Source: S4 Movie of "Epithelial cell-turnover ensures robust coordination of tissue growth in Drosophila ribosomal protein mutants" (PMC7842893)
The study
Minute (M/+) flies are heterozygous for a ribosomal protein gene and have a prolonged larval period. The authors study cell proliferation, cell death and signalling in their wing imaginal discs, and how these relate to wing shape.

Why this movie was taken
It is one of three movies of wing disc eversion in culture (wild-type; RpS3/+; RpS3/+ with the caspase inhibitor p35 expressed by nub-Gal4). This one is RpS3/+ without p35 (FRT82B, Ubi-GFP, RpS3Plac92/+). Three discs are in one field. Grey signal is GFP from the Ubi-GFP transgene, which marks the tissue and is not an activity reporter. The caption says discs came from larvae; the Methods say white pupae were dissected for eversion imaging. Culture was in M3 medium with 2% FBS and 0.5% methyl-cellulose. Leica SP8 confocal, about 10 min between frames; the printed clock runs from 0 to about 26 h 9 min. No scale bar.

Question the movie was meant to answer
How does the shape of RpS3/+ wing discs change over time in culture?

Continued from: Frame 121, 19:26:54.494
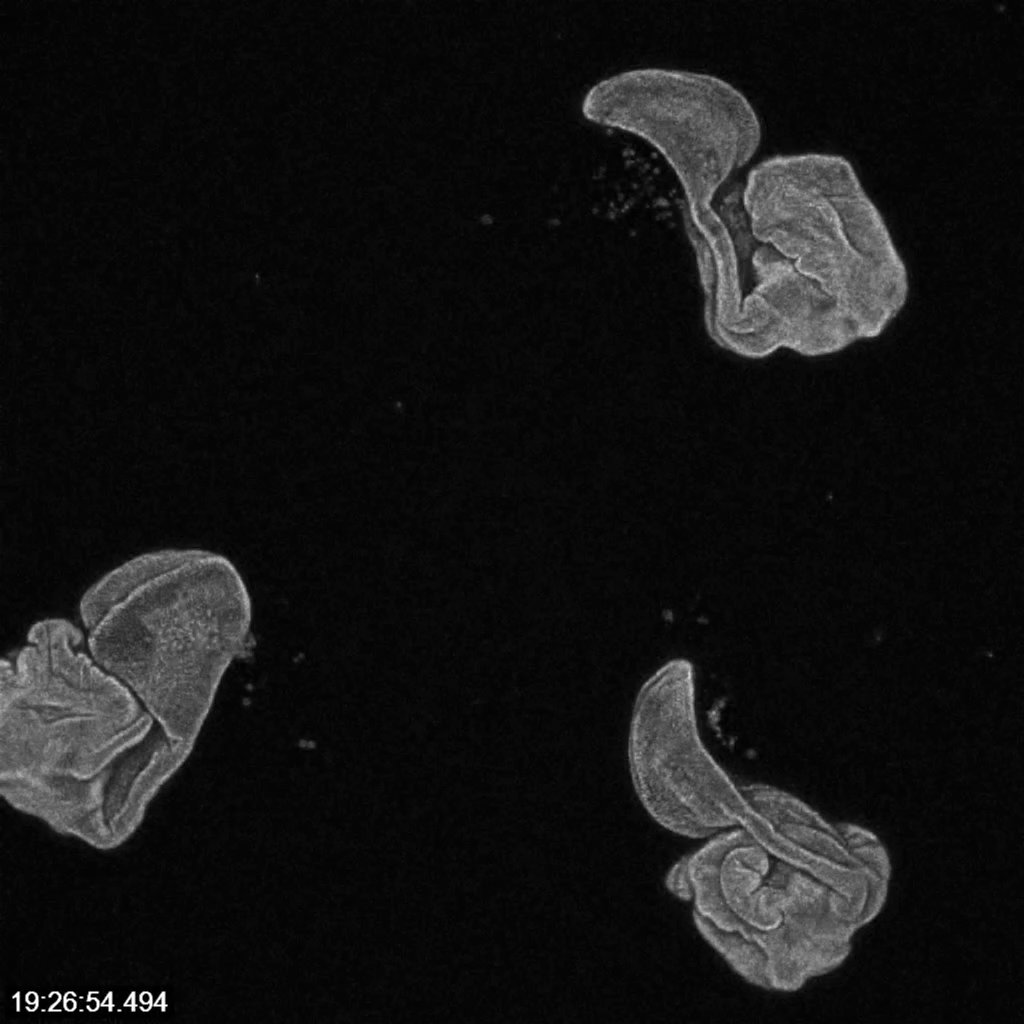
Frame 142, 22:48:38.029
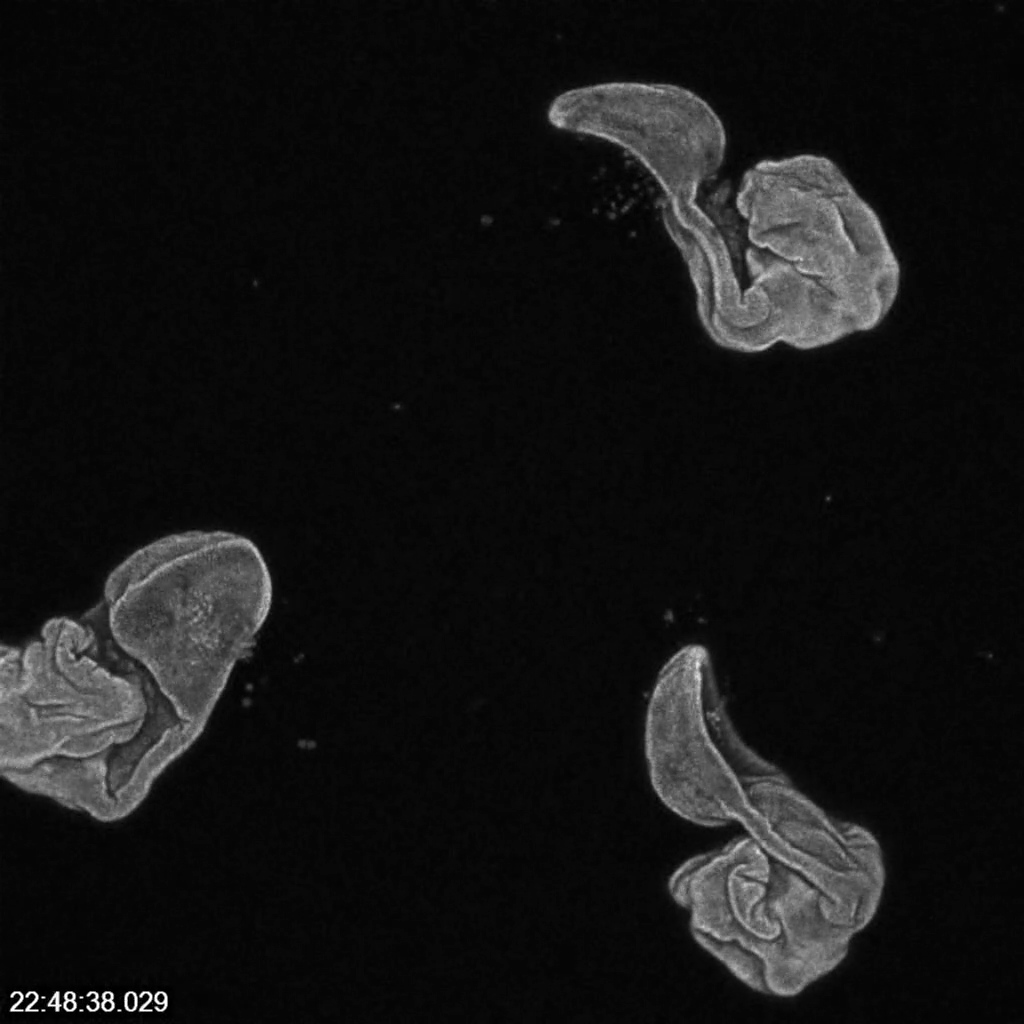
The everted discs slowly unbend, with no new burst of shape change. Each disc's greatest span grows by only about 4 per cent. Blade and notum separate further in the upper and lower-left discs: the upper blade swings outward on its hinge and looks slimmer, while the lower-left notum draws back until a clear gap runs along the blade's base. Residual contraction or relaxing hinge folds could drive this, since growth would not specifically pull the parts apart.

Dim tissue shows across the lower-left gap and, from about 20 to 21 h, emerges along the concave side of the lower-right blade as its inner convex line fades. It is probably deeper epithelium revealed by tilting or curling, though a peripodial remnant is possible. This makes some of the sickle shape likely to be a cupped blade seen obliquely, so the outline alone is a poor measure of wing shape.

The speckled patch on the lower-left blade tightens into a smaller cluster. These may be trapped or dying cells, or surface cells caught in focus. Beside the upper blade most loose bodies stay where they were; those beside the lower-right blade disappear from view as the emerging tissue moves over them, so their loss is probably concealment and not clearance. Late shedding is not evident.

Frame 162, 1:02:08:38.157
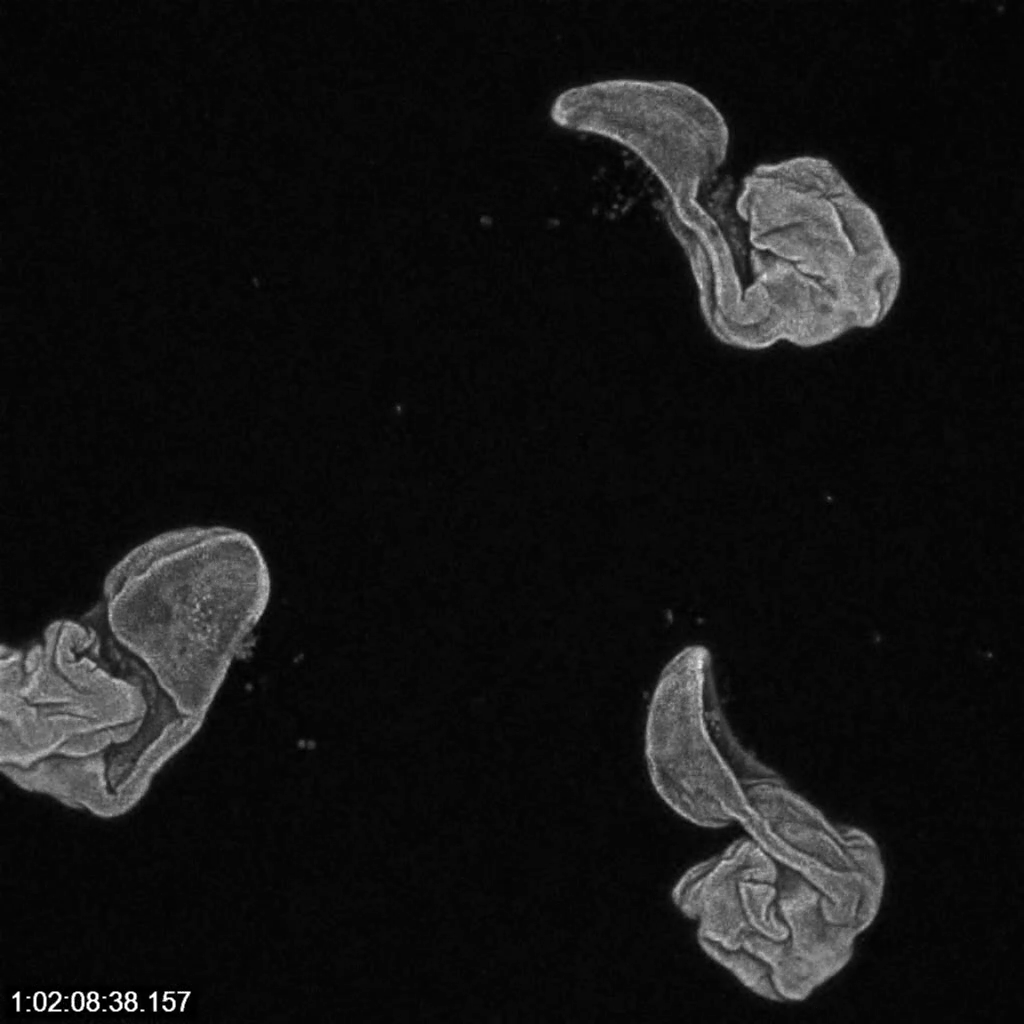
The discs have reached a mechanical plateau: in all three, blade, hinge and notum keep almost the same shape for over three hours, and the slow unbending has nearly stopped. Only small adjustments remain, such as a furrow in the lower-right notum changing shape. The forces driving eversion have probably been spent or come into balance, though tissue running down in culture could also halt remodelling. Continuous epithelial edges and retained Ubi-GFP argue against gross disintegration, but do not show that the cells are still active.

In intact pupae, hinge contraction pulls on a blade anchored to the cuticle by apical matrix, stretching it further. These explants lack that anchorage, so a stable curved blade need not be a finished wing shape.

The speckled cluster on the lower-left blade persists without clearly spreading, leaving its identity open. RpS3/+ discs can thus evert and form blades in culture; whether cell death distorts those blades requires the wild-type and p35 movies.

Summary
A wing disc everts when its peripodial covering opens and withdraws and its columnar sheet folds into a two-layered blade; in other discs the pouch bilayer forms before the covering is lost (PMC11637009). These three RpS3/+ discs began as closed sacs with hinge clefts, seen face-on. They shrank and began curling over the first 3.5 h and folded strongly by 6 h 51. From about 8 h a punctate band, probably the peripodial edge, retreated off notum and hinge onto the pouch. The discs then flipped open one after another between about 8 h 53 and 9 h 33, and the bright crowded cells slid off the wing tip into the concavity. By 12 h 43 the pouch was a tapering blade in two discs and a rounded paddle in the third. Blades lengthened and hinges narrowed until about 16 h, while the notum rounded up and wrinkled. Two blades bowed by about 18 h; slow unbending followed, then little change from about 22 h 49 to 26 h 9. Peripodial rupture and matrix remodelling are inferred, because Ubi-GFP marks neither.

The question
The movie clearly answers how RpS3/+ discs change shape: closed sac (0 h), tightly folded body (6 h 51), open crescent (about 9 h 13 to 9 h 33), narrow or paddle-like blade (12 h 43), then blade on a slender hinge (19 h 27), largely stable to 26 h 9. Two discs end with sickle-shaped blades and one with a broader, ridged blade. The wild-type movie shows the same sequence, including the punctate band sliding off the wing, and its one fully visible blade also bows, so opening and bowing are not peculiar to RpS3/+. In the p35 movie the three discs end heavily folded and wrinkled; one extends a blade-like lobe but none makes a smooth blade on a slender hinge. This fits caspase activity helping RpS3/+ discs take a normal shape. It is not proof: each movie has only two or three discs, one p35 disc had extra pouch folds from the start, p35 can keep damaged cells alive, and wild-type with p35 is not shown. Viewing angle and the missing scale bar rule out fine comparison of blade shape.

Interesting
First, all three discs flipped open within about 40 minutes after hours of slow folding. Tension could build until peripodial tissue fails, or the columnar sheet could invert its own curvature, which cultured discs do within five minutes (PMC13728232). The two wild-type discs began opening within about half an hour of each other, so near-synchrony is not special to Minute discs. The clock shows imaging restarting at 8 h 43, just before, but the other restarts bring no jump. I am confident of the timing and unsure of the mechanism. Cutting the peripodial layer before 8 h, or blocking hinge myosin, with membrane markers, would separate them.

Second, the GFP-positive bodies beside the upper blade were uncovered between about 13 h 15 and 14 h 45 as it swung away, and stayed put. They were probably left there earlier and do not mark a late wave of death. They and the speckled cluster on the lower-left blade could be peripodial, apoptotic or blood cells. A live caspase sensor with peripodial and blood-cell markers would tell.

Third, two blades bow into sickles, suggesting unequal dorsal–ventral or anterior–posterior length or contraction, or a cupped blade seen obliquely. Since a wild-type blade bows too, this is probably a feature of unanchored blades in culture. Three-dimensional imaging with compartment markers, in all three genotypes, would measure it.

